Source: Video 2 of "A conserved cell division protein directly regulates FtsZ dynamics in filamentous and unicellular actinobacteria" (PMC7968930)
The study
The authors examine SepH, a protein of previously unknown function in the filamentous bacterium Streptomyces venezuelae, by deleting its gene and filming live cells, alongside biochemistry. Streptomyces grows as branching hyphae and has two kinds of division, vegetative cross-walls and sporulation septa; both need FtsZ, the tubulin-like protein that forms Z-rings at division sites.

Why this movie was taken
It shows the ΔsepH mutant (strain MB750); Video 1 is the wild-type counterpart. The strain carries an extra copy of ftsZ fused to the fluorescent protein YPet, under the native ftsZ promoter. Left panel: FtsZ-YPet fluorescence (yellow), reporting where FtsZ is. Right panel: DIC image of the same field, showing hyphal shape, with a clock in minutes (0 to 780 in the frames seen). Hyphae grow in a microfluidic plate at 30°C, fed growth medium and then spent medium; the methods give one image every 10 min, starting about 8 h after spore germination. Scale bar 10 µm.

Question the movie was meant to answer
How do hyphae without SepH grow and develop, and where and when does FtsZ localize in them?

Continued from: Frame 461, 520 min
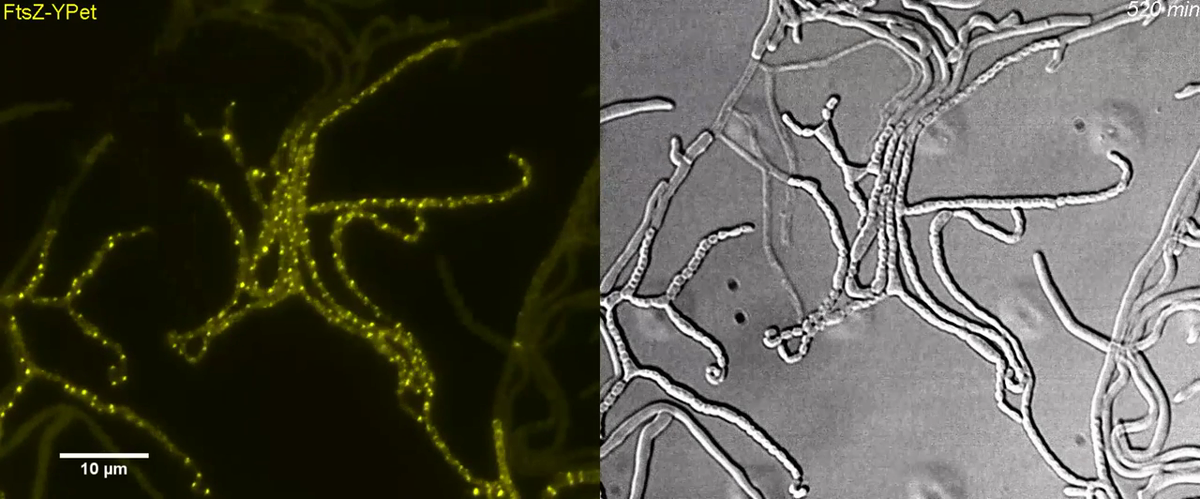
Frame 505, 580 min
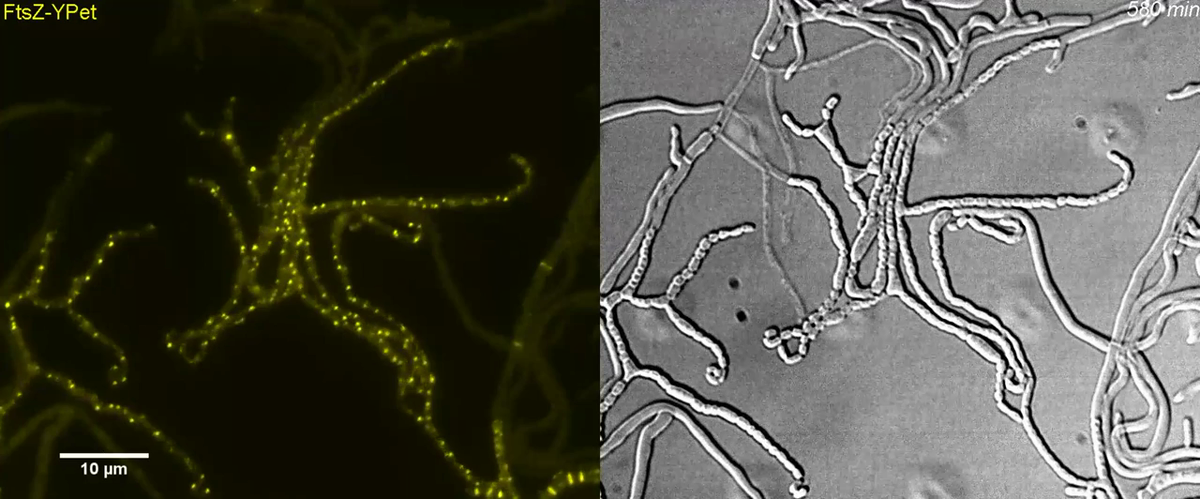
The ΔsepH sporulating hyphae now shift from ladder dismantling to slow spore maturation. In the bundle and right-hand side branch, the diffuse FtsZ-YPet between dots keeps fading and dot-like remnants stand out, with no new bars forming. This fits falling FtsZ levels after septation, although bleaching could contribute to the general dimming. In DIC, the bundle and side branch look more beaded, probably as prespores round up and remodel their walls.

The first chain now breaks. The hypha from the right-hand network reaches the curved hypha's hooked tip by about 540 min, then slides between it and the side branch, gaining roughly 10 µm in the hour; by 580 min the hook has been pushed aside and ends in a free bead where it joined the arch. The arch itself has gone pale and granular in DIC and lost its foci, so that compartment may be dead. The push probably tore the chain at a weak septum, which implies the septum was complete.

On the left, another hypha extends about 6 µm to the lysed trunk. In the right-hand network, two tiny foci at 560 min become a single bright cross-band by 570 min, probably a vegetative Z-ring, so FtsZ still assembles there while the spore chains lose it.

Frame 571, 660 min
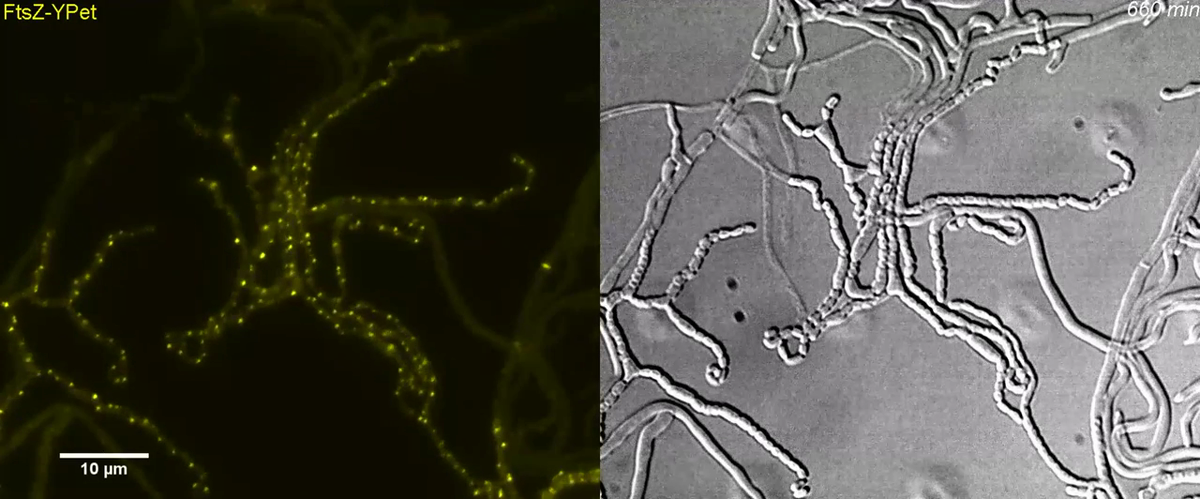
The ΔsepH spore chains now break and loosen at their septa. The curved hypha straightens, bends sharply where it meets the bundle's lower arm by 590 min, and then parts there, its ends offset. The upper right chain, already beaded, kinks from about 590–600 min and becomes a zigzag by 630–650. The side branch's curl turns angular too. A continuous tube would bend smoothly, so this implies complete septa with adjoining walls partly split, although few spores separate cleanly. Sporulation septation therefore can finish without SepH at least locally.

FtsZ-YPet haze continues to fade while dot-like remnants persist.

A further collapse occurs: the vegetative hypha that reached the lysed trunk grows beyond it until about 630 min, then between 630 and 640 min becomes thin and flat and loses its FtsZ-YPet, again probably lysis of unknown cause.

In the right-hand network, the isolated band shows the full course of a vegetative cross-wall: it stays in place, narrows toward a spot after 620 min, and in DIC a transverse line appears exactly there, faint at 620 and sharp at 630 min. The wall thus becomes visible about 50–60 min after the ring formed, without SepH.

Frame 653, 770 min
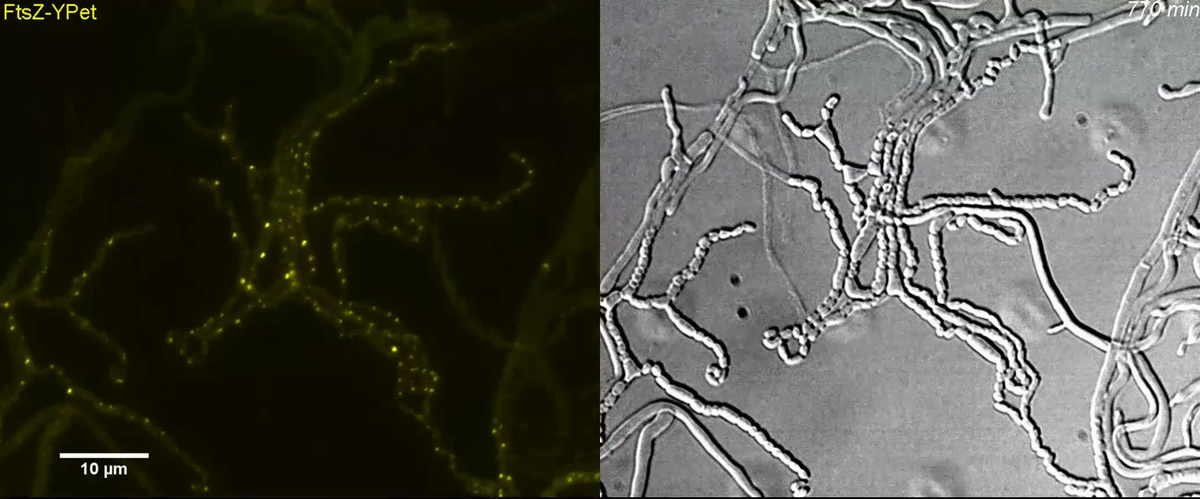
The ΔsepH spore chains now separate slowly as the last FtsZ fades, with no new ladders. The side branch's curl breaks into more distinct beads from about 700 min, and the upper right chain stays kinked, strengthening the case for complete septa there. Most chains remain attached at 770 min, so separation is slow or incomplete.

FtsZ-YPet haze and many dots dim further, while a few foci near the bundle's lower junction stay bright and in place. These are probably stable remnants or clusters rather than active division rings; bleaching may add to the general dimming. In Video 1, wild-type spore chains also keep such dots for hours.

Vegetative growth continues in places: a hypha growing down across the kinked upper right chain extends roughly 8 µm without a visible ladder, slowing after 700 min; another advances more than 10 µm along the collapsed left trunk; and the curved vegetative hypha beneath the side branch starts a lateral branch by about 680–700 min that then barely lengthens. The isolated band in the right-hand network shrinks and weakens while the transverse line at its site stays sharp in DIC, as expected when FtsZ leaves a completed cross-wall.

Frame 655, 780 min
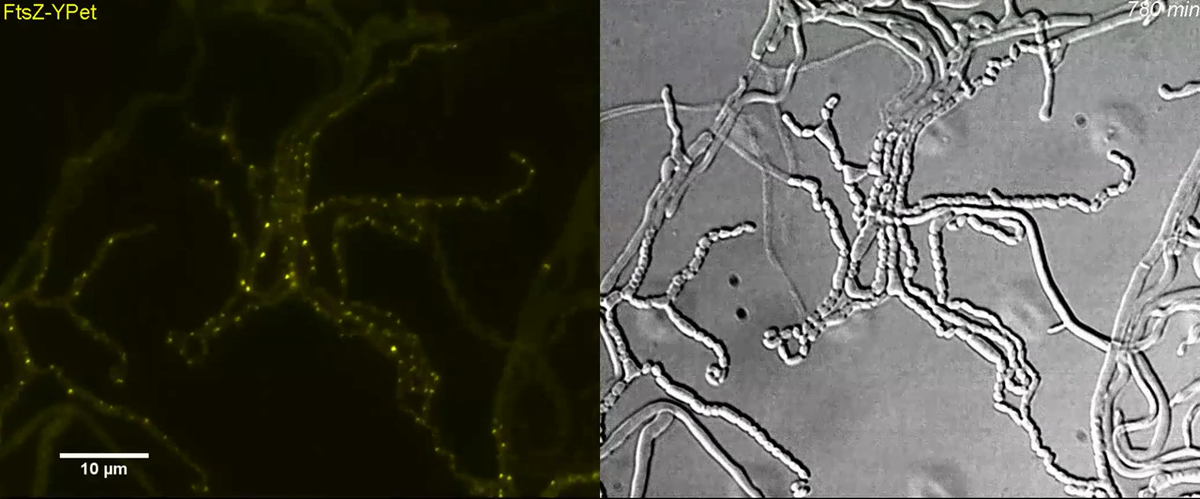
The ΔsepH mycelium barely changes in these last 10 min. The spore chains stay beaded and attached, no new ladder forms, and the remaining FtsZ-YPet foci hold their places. Stable foci without renewed rings fit remnants left after septation, so division here appears finished and any further spore separation is slow.

The end state shows that septation was uneven. Near the bundle's fork and in its lower arms, compartments roughly 4–6 µm long sit beside beads of about 1.3 µm. Several occupy the very stretches where FtsZ stayed diffuse while neighbouring ladders condensed, so missing or failed rings probably left these compartments undivided. Branch junctions may also disturb ring spacing, although the lower-arm example is not at a junction. In Video 1, the long wild-type ladder measured has no gap above about 2.4 µm, which makes a SepH effect plausible, but one hypha cannot settle it.

Overall, hyphae without SepH grow, build ladders and septate at many sites. SepH therefore looks less like an essential division protein than one that may make FtsZ assembly more reliable.

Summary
*Streptomyces* hyphae grow at their tips while FtsZ builds sparse vegetative cross-walls, then switch to ladders of rings that divide hyphae into spores. Here, ΔsepH hyphae extended and branched vigorously from 0 min, with FtsZ-YPet mostly diffuse; many foci flickered, while a few bands settled from about 60 min and held. From about 180–210 min, closely spaced bands appeared, first in particular segments, and by 250–330 min most young branches carried ladders that sharpened as the signal between rings fell. Tips of laddering hyphae slowed, curled and stopped. Some stretches never resolved into rings. Ladders came apart roughly in the order they formed, at 330–380 min in the lower left and around 400–520 min in the bundle and side branch, leaving dots. DIC showed transverse lines from about 280 min, beading by 520 min, and chains breaking or kinking from about 580 min, implying complete septa in places. A vegetative ring formed at 570 min and a wall was visible there by 630 min. Vegetative hyphae kept growing alongside; parts of the mycelium collapsed at 100–110, 460–470 and 630–640 min. At 780 min most chains remained attached, with uneven compartments.

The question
The movie shows clearly that hyphae without SepH grow, branch, make some sealing cross-walls and sporulate, and that FtsZ moves from diffuse signal and isolated bands (0–160 min) to ladders (about 210–400 min), then to dots (520–780 min). Comparison with Video 1 suggests where they differ. At 200 min three ΔsepH hyphal stretches carried about one lasting ring per 15 µm, amid many flickering foci, against one per 8 µm in one wild-type hypha. Where ladders resolved, spacing was alike (means of 1.2–1.3 µm in both), but the mutant left stretches without rings that became compartments of 4–6 µm. SepH may therefore help FtsZ assemblies become lasting rings rather than set their spacing. The sample is small and the two movies are not matched for age, so firm claims need counts over many hyphae.

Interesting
1. Collapses at 100–110 and 460–470 min stopped at sites of long-lived FtsZ bands. In other work, cross-walls contain lysis in wild type, while an *ftsZ* mutant is largely destroyed (PMC5680176). I am fairly confident that these ΔsepH rings sealed, but not of the cause of lysis or any link to SepH. Propidium iodide with a membrane dye, or laser puncture of single compartments, in both strains, would test this and count functional walls.

2. One segment of the left trunk's lateral branch banded early (190–210 min), never resolved, went diffuse by 380 min and collapsed with its trunk. Its FtsZ probably assembled without making septa. The abortive course is clear, its dependence on SepH is not. Membrane staining with FtsZ-YPet in both strains, and restoring *sepH*, would tell.

3. FtsZ-YPet dots outlasted the rings by hours. Wild-type chains in Video 1 also keep dots, so they are probably not a SepH defect. They could be stable polymers, aggregates or remnants at spore poles, and the extra tagged copy may contribute. Photobleaching recovery, septal membrane staining and a strain without the extra *ftsZ* copy, stained for native FtsZ, would help.

